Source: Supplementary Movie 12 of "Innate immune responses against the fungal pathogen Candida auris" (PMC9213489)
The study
The authors compare how innate immune cells respond to two yeasts, Candida auris (strain BJCA001) and Candida albicans (strain SC5314), in cell culture and in mice.

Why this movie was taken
It is one of a set of live recordings of phagocytes mixed with one or the other yeast. The supplement lists this one as live wild-type C. albicans with mouse bone marrow-derived macrophages (BMDMs), about one yeast per macrophage, added just before imaging. No species label is printed in the frames, so the species rests on that list and is not certain; the companion movie uses C. auris. Single greyscale transmitted-light panel, with no fluorescent marker. The large cells are the macrophages; the small oval cells, single or joined, are the yeast. One image per minute for about 1 h; the printed clock runs from 00:00 to 00:59 (hours:minutes). Scale bar 10 µm.

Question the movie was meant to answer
Do the macrophages take up the yeast during the first hour together, how many do so, and how many yeast does each take up?

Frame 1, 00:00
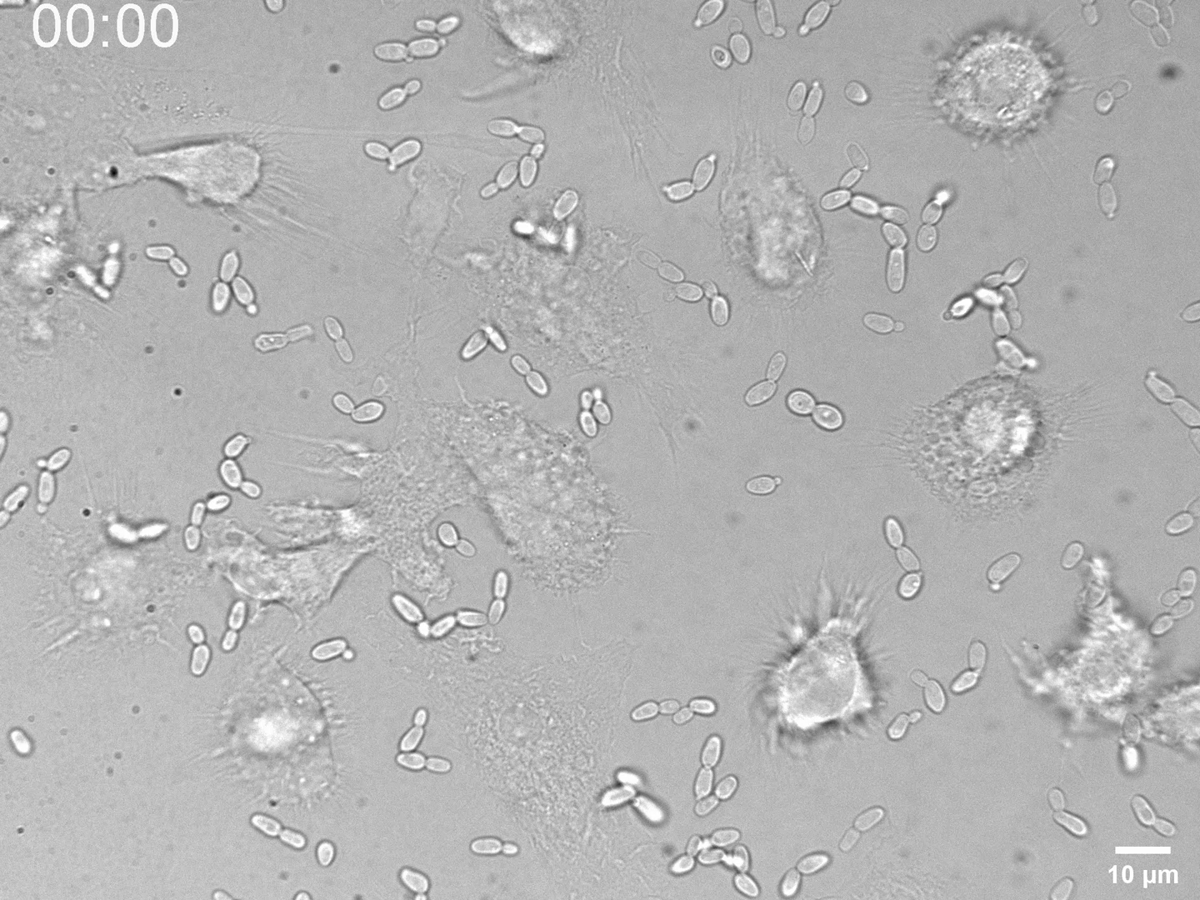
Mouse bone marrow-derived macrophages have just met live budding yeast, and the recording asks whether they engulf them within an hour, and how many each takes. In other work, macrophages recognise fungal wall sugars through receptors such as Dectin-1 (β-glucan) and mannose-binding lectins; actin then pushes membrane around the yeast, and the sealed phagosome matures into a killing compartment. Wall mannan can hide the β-glucan, so surface chemistry as well as chance contact can set uptake.

The species is doubtful. These yeast are slim ovals in pairs, short chains and budding groups, without an evident germ tube. In the companion movie listed as C. auris, rounder yeast put out germ tubes within about ten minutes, which C. albicans does and C. auris is reported not to, since its isolates make no hyphae (PMC4990711). The two listings are probably swapped, so this is probably C. auris.

The macrophages vary: some are thinly spread, others compact and fringed with fine filopodia or retraction fibres that could catch yeast. One is packed with clear vesicles, probably macropinosomes or other vacuoles; a yeast-sized oval low in it could already be cargo. Individual yeast clearly outnumber macrophages, despite the nominal one-to-one dose. Most lie free, a few touch or overlap macrophages, and a single transmitted-light plane cannot separate contact from uptake.

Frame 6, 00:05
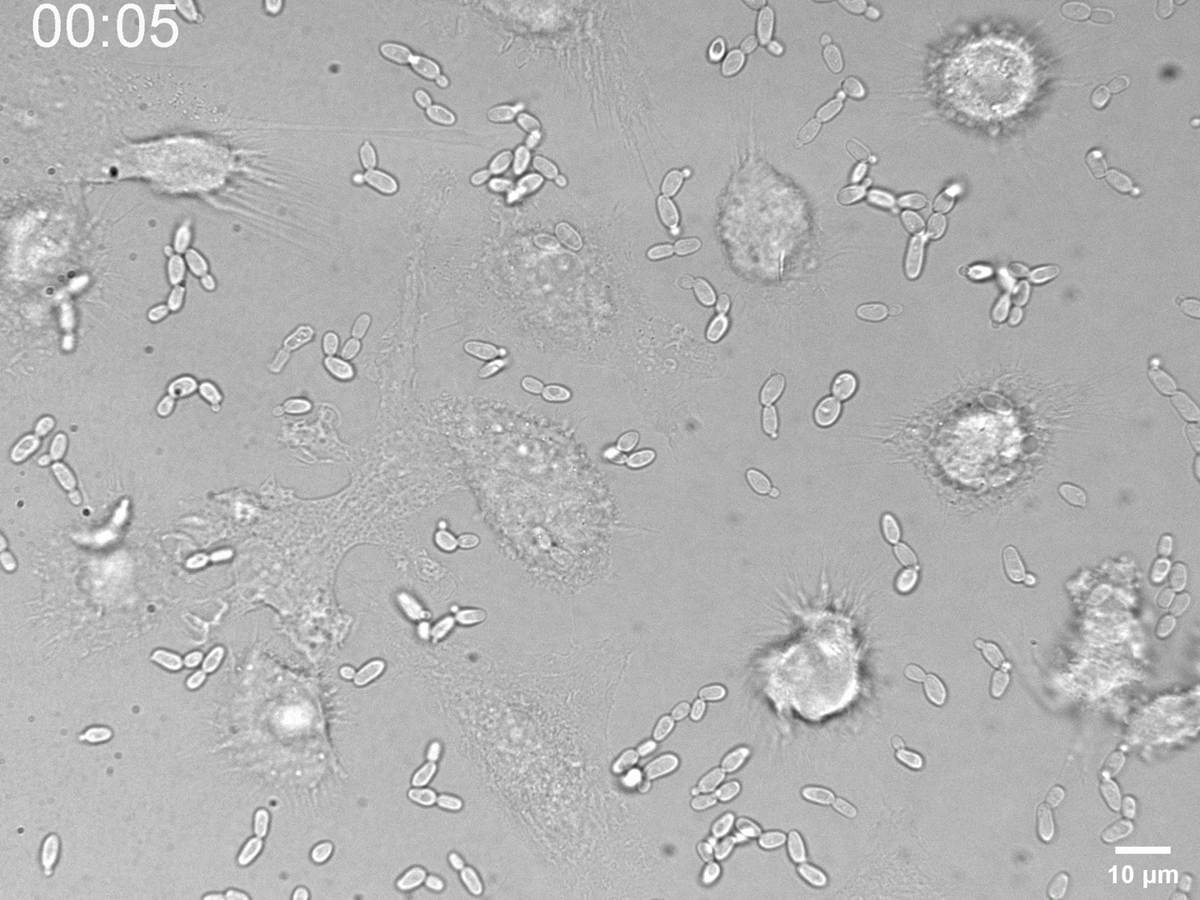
Macrophages have begun engulfing yeast within minutes of contact. The vesicle-rich macrophage had a yeast at its upper margin; by 00:01 it had raised a ruffle there, and by 00:02 the ruffle had subsided, leaving an oval outline within the cell border. The large spread macrophage in the centre met yeast at its lower edge, ruffled, and now holds oval outlines. The upper tip of the lower-right macrophage swelled around an oval body that remains within it. The flat upper-central macrophage had a cluster lying over its upper edge; from 00:03 a pair comes into focus there, and by 00:05 the rest of the cluster has moved off while the pair stays within the cell's footprint. This sequence fits actin-driven phagocytic cups closing into phagosomes, although one focal plane cannot prove closure.

A smooth round vacuole at the side of the vesicle-rich cell sharpens, but it was already faintly there at 00:00, so it need not come from the ruffle. Yeast-sized ovals low in the same cell, one of them visible from the start, may be yeast already inside.

The spiny macrophage and the round upper-right one show no clear uptake. Many free yeast shift and tumble, so local encounters probably limit who feeds first.

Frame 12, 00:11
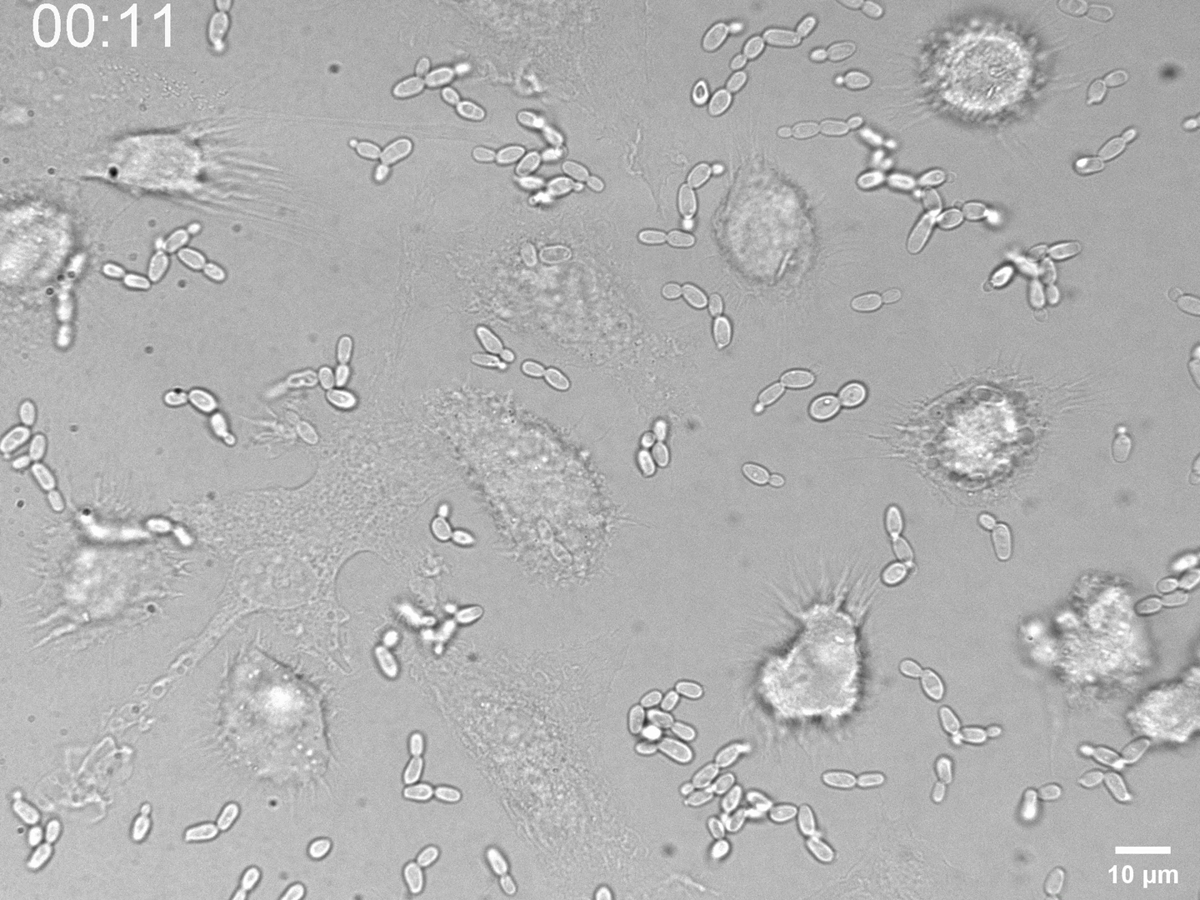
The macrophages are still reaching for yeast, but contact is outpacing uptake. The thin macrophage at lower left shows this best. It first ruffles around a chain near its edge, then sends out a long, narrow process whose ruffled tip advances as the chain shifts away; at 00:11 the chain still lies beyond it. Actin polymerising at the tip probably drives this, but the frames cannot tell chemotaxis from chance exploration. Along the same cell's upper edge, ruffles gather over a single yeast and leave a faint oval within the lamella, so uptake is likely there.

The flat upper-central macrophage holds two ovals that turn together within its footprint, probably an ingested pair. The large central and lower-right macrophages keep theirs, and the latter rounds up around its cargo while pushing out a side protrusion. The vesicle-rich cell flattens to reveal a ring of compartments, too many to count as yeast here.

Most yeast remain free, without clear germ tubes.

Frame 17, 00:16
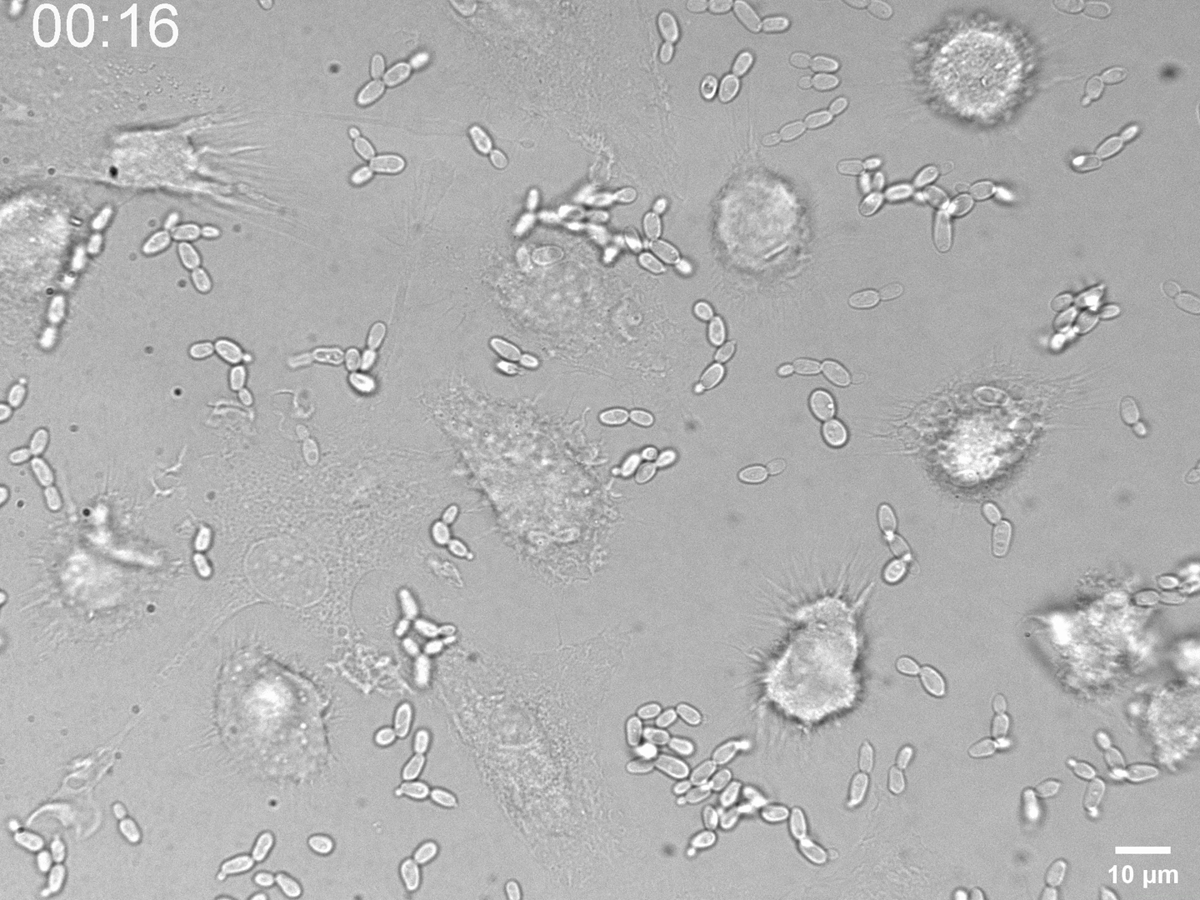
The macrophages now have more yeast within reach, yet few new uptakes follow, so engulfment after contact also looks limiting. The thin lower-left macrophage advances its ruffled process until the tip curves against the chain it had missed, while the stalk behind it narrows. It also ruffles near another chain by its right side, so actin-driven probing occurs at several sites; neither chain is clearly enclosed.

The lower-right macrophage withdraws its side protrusion. Around 00:15 a chain overlaps its upper margin and an oval appears there, perhaps early uptake of one end. Chains may be harder to enclose because membrane must extend along the whole length, but this is a guess.

A yeast cluster drifts onto the upper-central macrophage, which keeps its probable ingested pair. The vesicle-rich macrophage spreads, making one yeast-sized oval in its upper margin clearer, consistent with retained cargo. The spiny and round upper-right macrophages still show no clear uptake.

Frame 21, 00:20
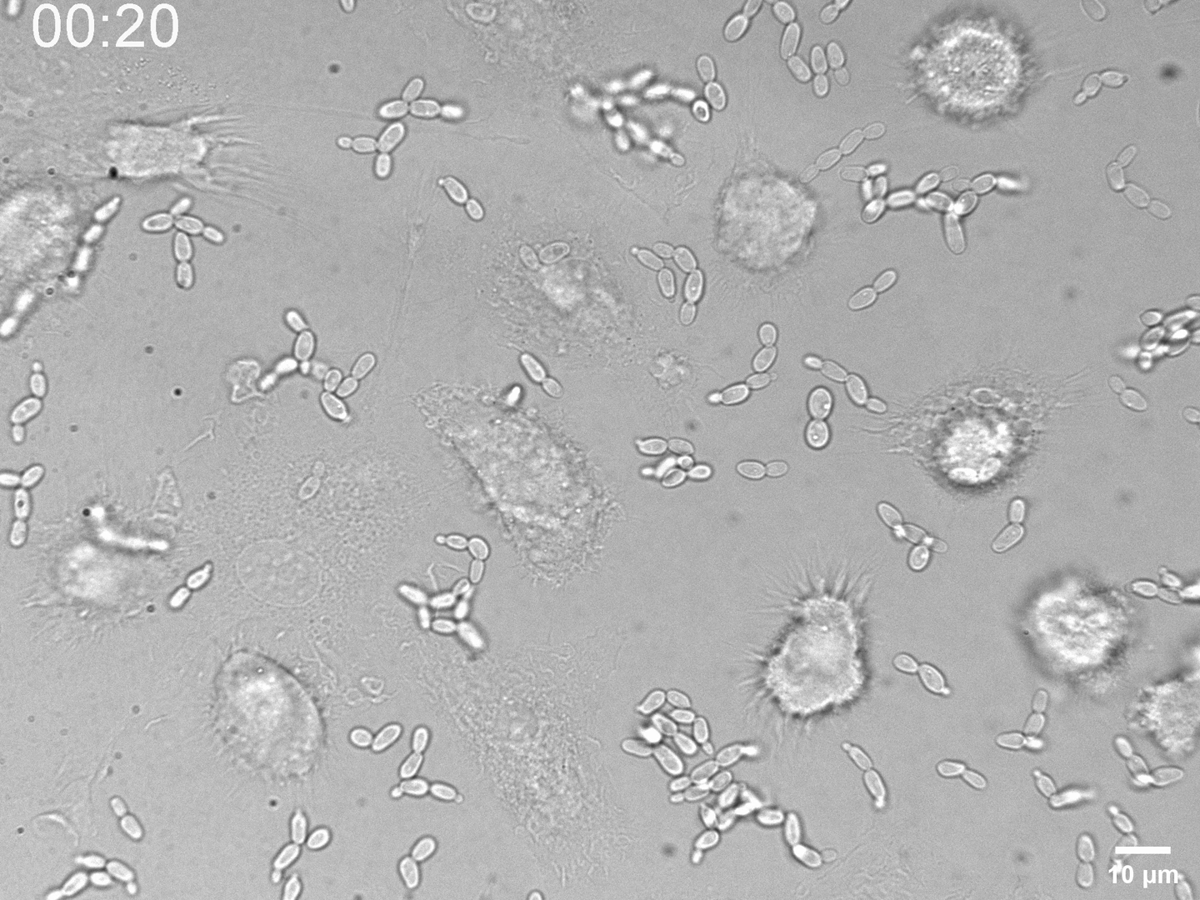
Most contacts in this interval end without capture, while yeast already taken up stay put or travel inward. The cluster lying on the upper-central macrophage drifts off, yet that cell keeps its pair of ovals, which strengthens the case that the pair is inside. In the thin lower-left macrophage, the yeast near the upper edge, now visible as a joined pair, shifts several micrometres toward the nucleus as the ruffle over it subsides. This fits a phagosome carried inward by actin flow or microtubule motors, although surface transport would look similar.

The same cell raises a looped ruffle against a neighbouring chain, but its long process flattens as its target chain moves away.

The lower-right macrophage draws in its pointed edge and rounds up, leaving the chain outside; the early uptake I suggested at 00:16 now looks doubtful. The vesicle-rich macrophage keeps its upper oval and shows bright ovals low in its body, probably existing cargo coming into view, since no yeast was seen entering there.

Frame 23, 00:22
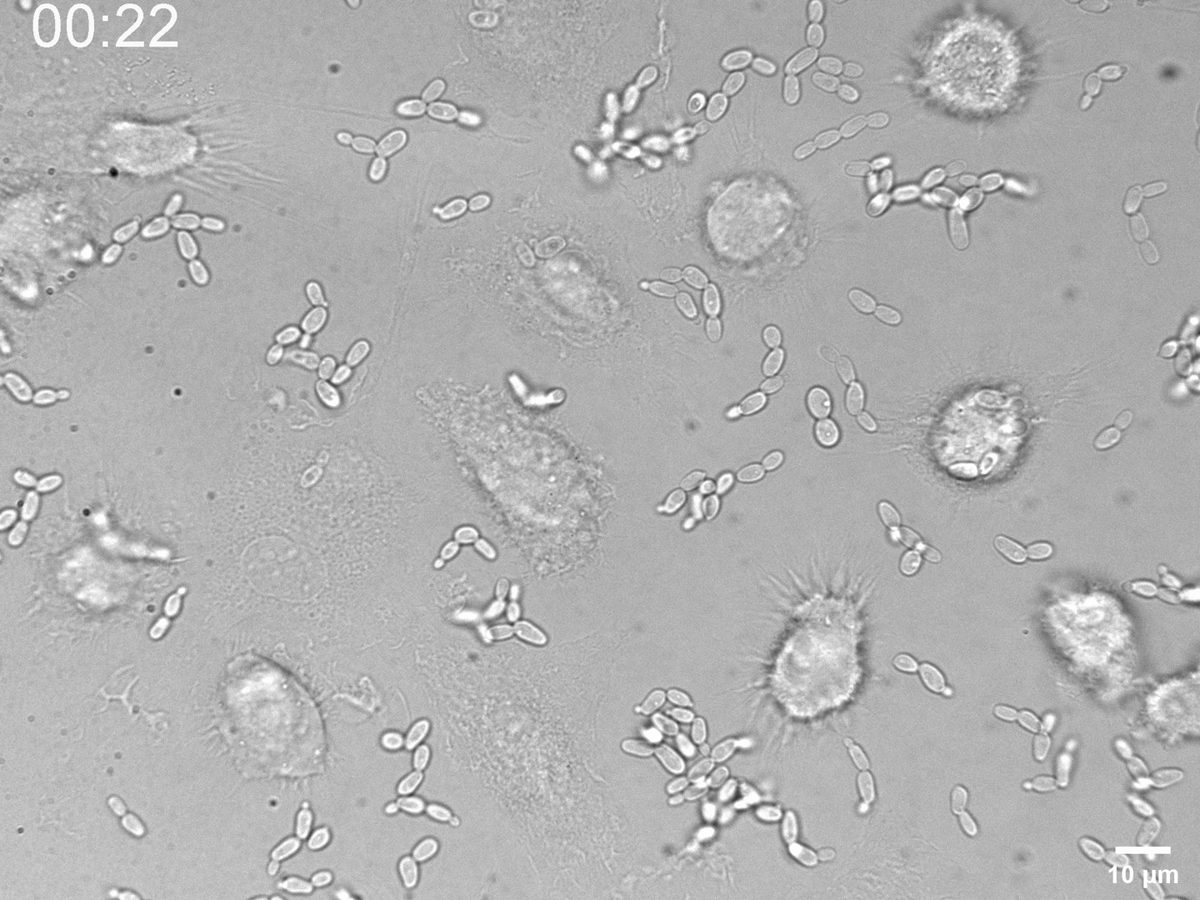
The vesicle-rich macrophage pulls in its thin lamella and gathers into a compact round body, probably by actomyosin contraction, leaving fine fibres where its edge had been. Its cargo stays with it: the upper oval now sits within the main body, and the two bright ovals at the opposite side sharpen into distinct, yeast-like outlines. That they persist through such a shape change favours internalised yeast over yeast resting on top, and gives a provisional count of at least three in this cell, two of them possibly a joined pair. The sharper outlines may partly reflect a change in focal height, and no new entry was seen.

The lower-right macrophage, round at 00:20, stretches toward its neighbour and nearly meets it, while its oval cargo stays at the opposite end. Carrying yeast has therefore not stopped it from moving.

The upper-central and thin lower-left macrophages keep their pairs, and the spiny one still shows no clear uptake.

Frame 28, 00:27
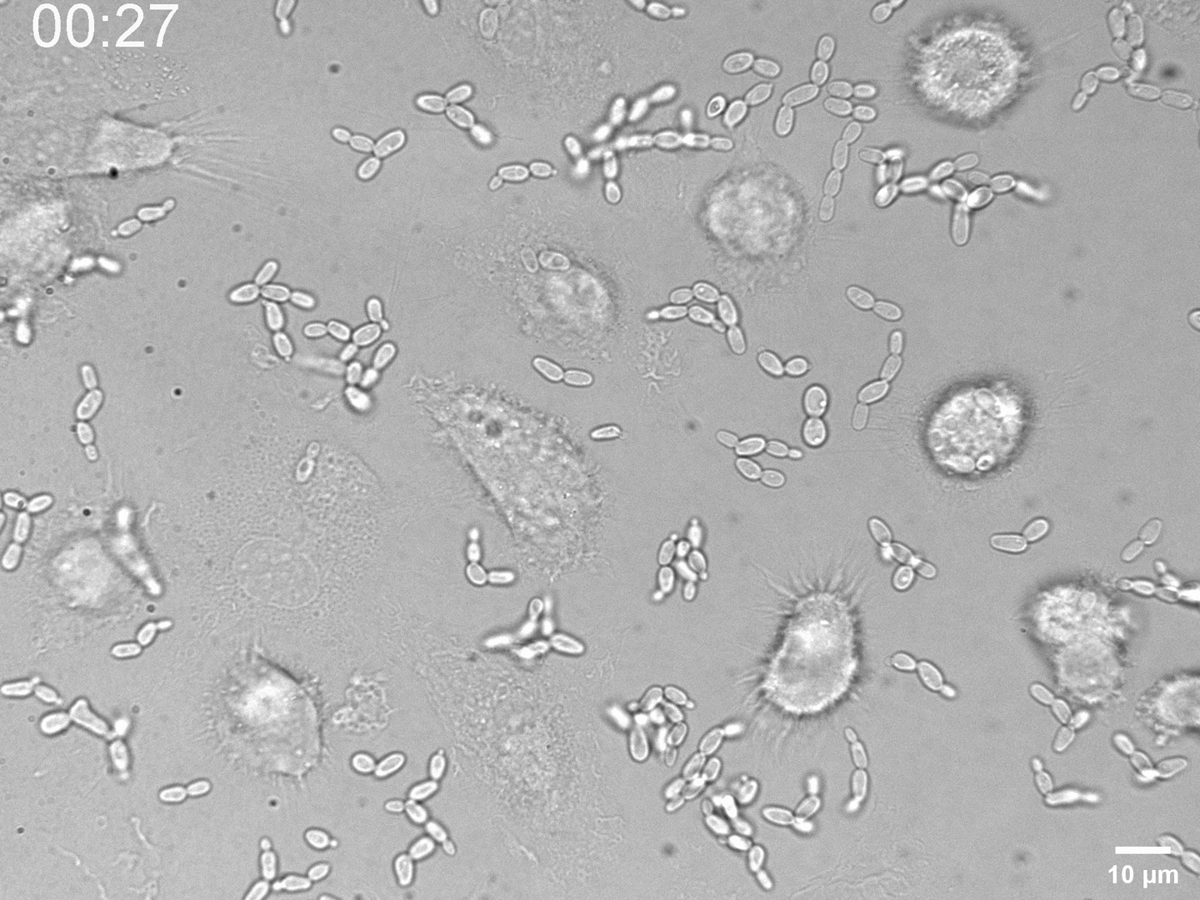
The lower-right macrophage keeps probing while carrying its cargo. It draws its leading lobe back by 00:24, exposing an oval in the main body, probably the yeast noted earlier, then extends again by 00:25. By 00:27 a broad lobe, pinched off from the body by a waist, meets a short chain beside its tip. Repeated protrusion and retraction fits cycles of actin assembly and actomyosin contraction, and it brings the cell into contact with new yeast, but the chain still lies outside.

The vesicle-rich macrophage stays round and retains its upper oval and lower pair, supporting a count of at least three. The upper-central and thin lower-left macrophages also keep their pairs.

The large central macrophage shows dark round vacuoles near its upper end, probably macropinosomes. Its cargo is hard to see for most of this interval, but at 00:26 a yeast-sized oval is outlined again low in the body, so the yeast probably only went out of focus.

No new engulfment is convincing, and the spiny macrophage remains without clear cargo.

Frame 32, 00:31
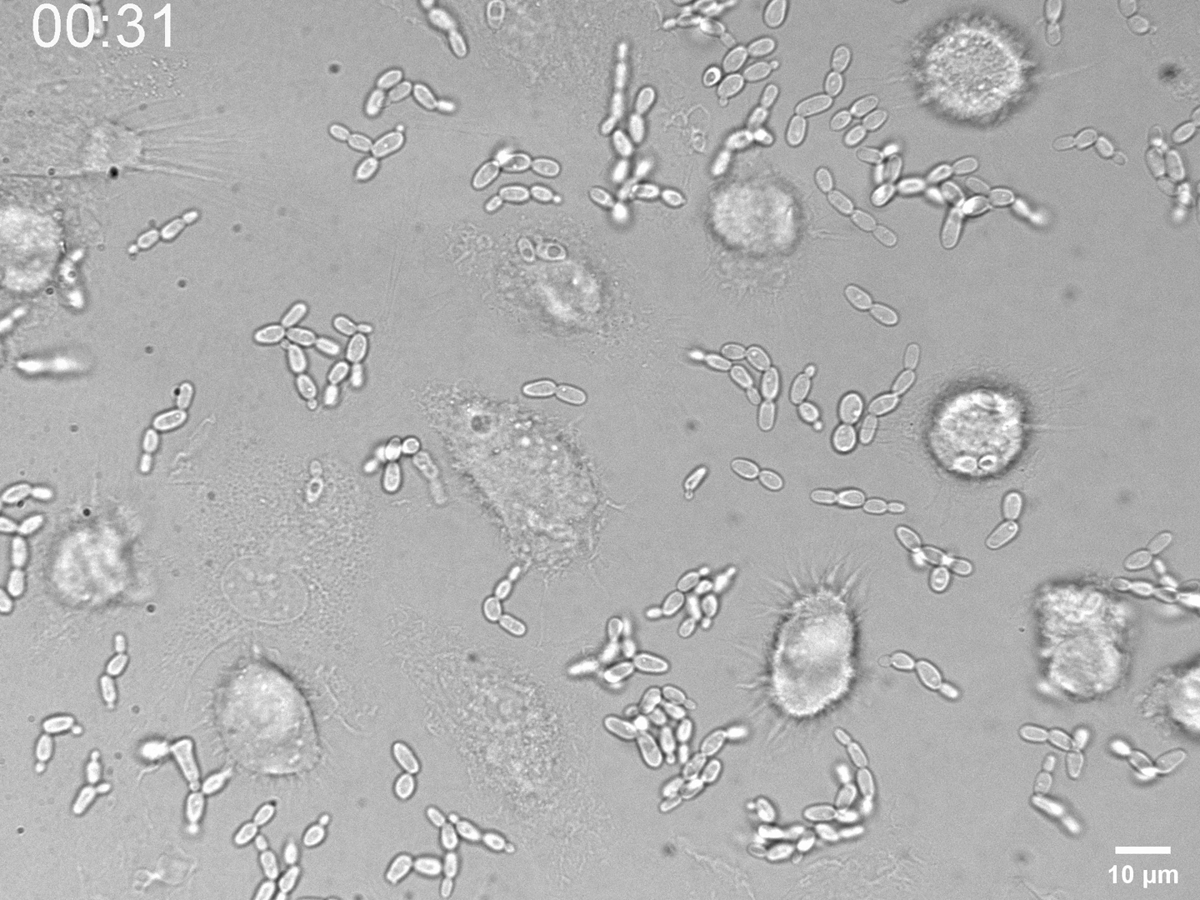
Cargo retention is outlasting contact with new yeast. The lower-right macrophage fills in the waist behind its lobe and becomes a broad block, as expected if cytoplasm flows back when the lobe stops extending. The chain it had met swings round and separates, so that contact ended without capture, probably because too little adhesion formed. Meanwhile two yeast-like ovals become clearer at the cell's other end, suggesting a count of two there, though a focus change could contribute.

A possible new uptake involves the compact macrophage at the left. A chain across its side turns and blurs against the cell through 00:30, then is no longer distinct at 00:31, when the cell looks rougher and fuller. Engulfment would fit, but the chain may have drifted out of focus.

The thin lower-left macrophage's pair shifts together with the nucleus, consistent with cargo carried by the cell. The upper-central and vesicle-rich macrophages keep theirs, and the spiny one remains without clear cargo.

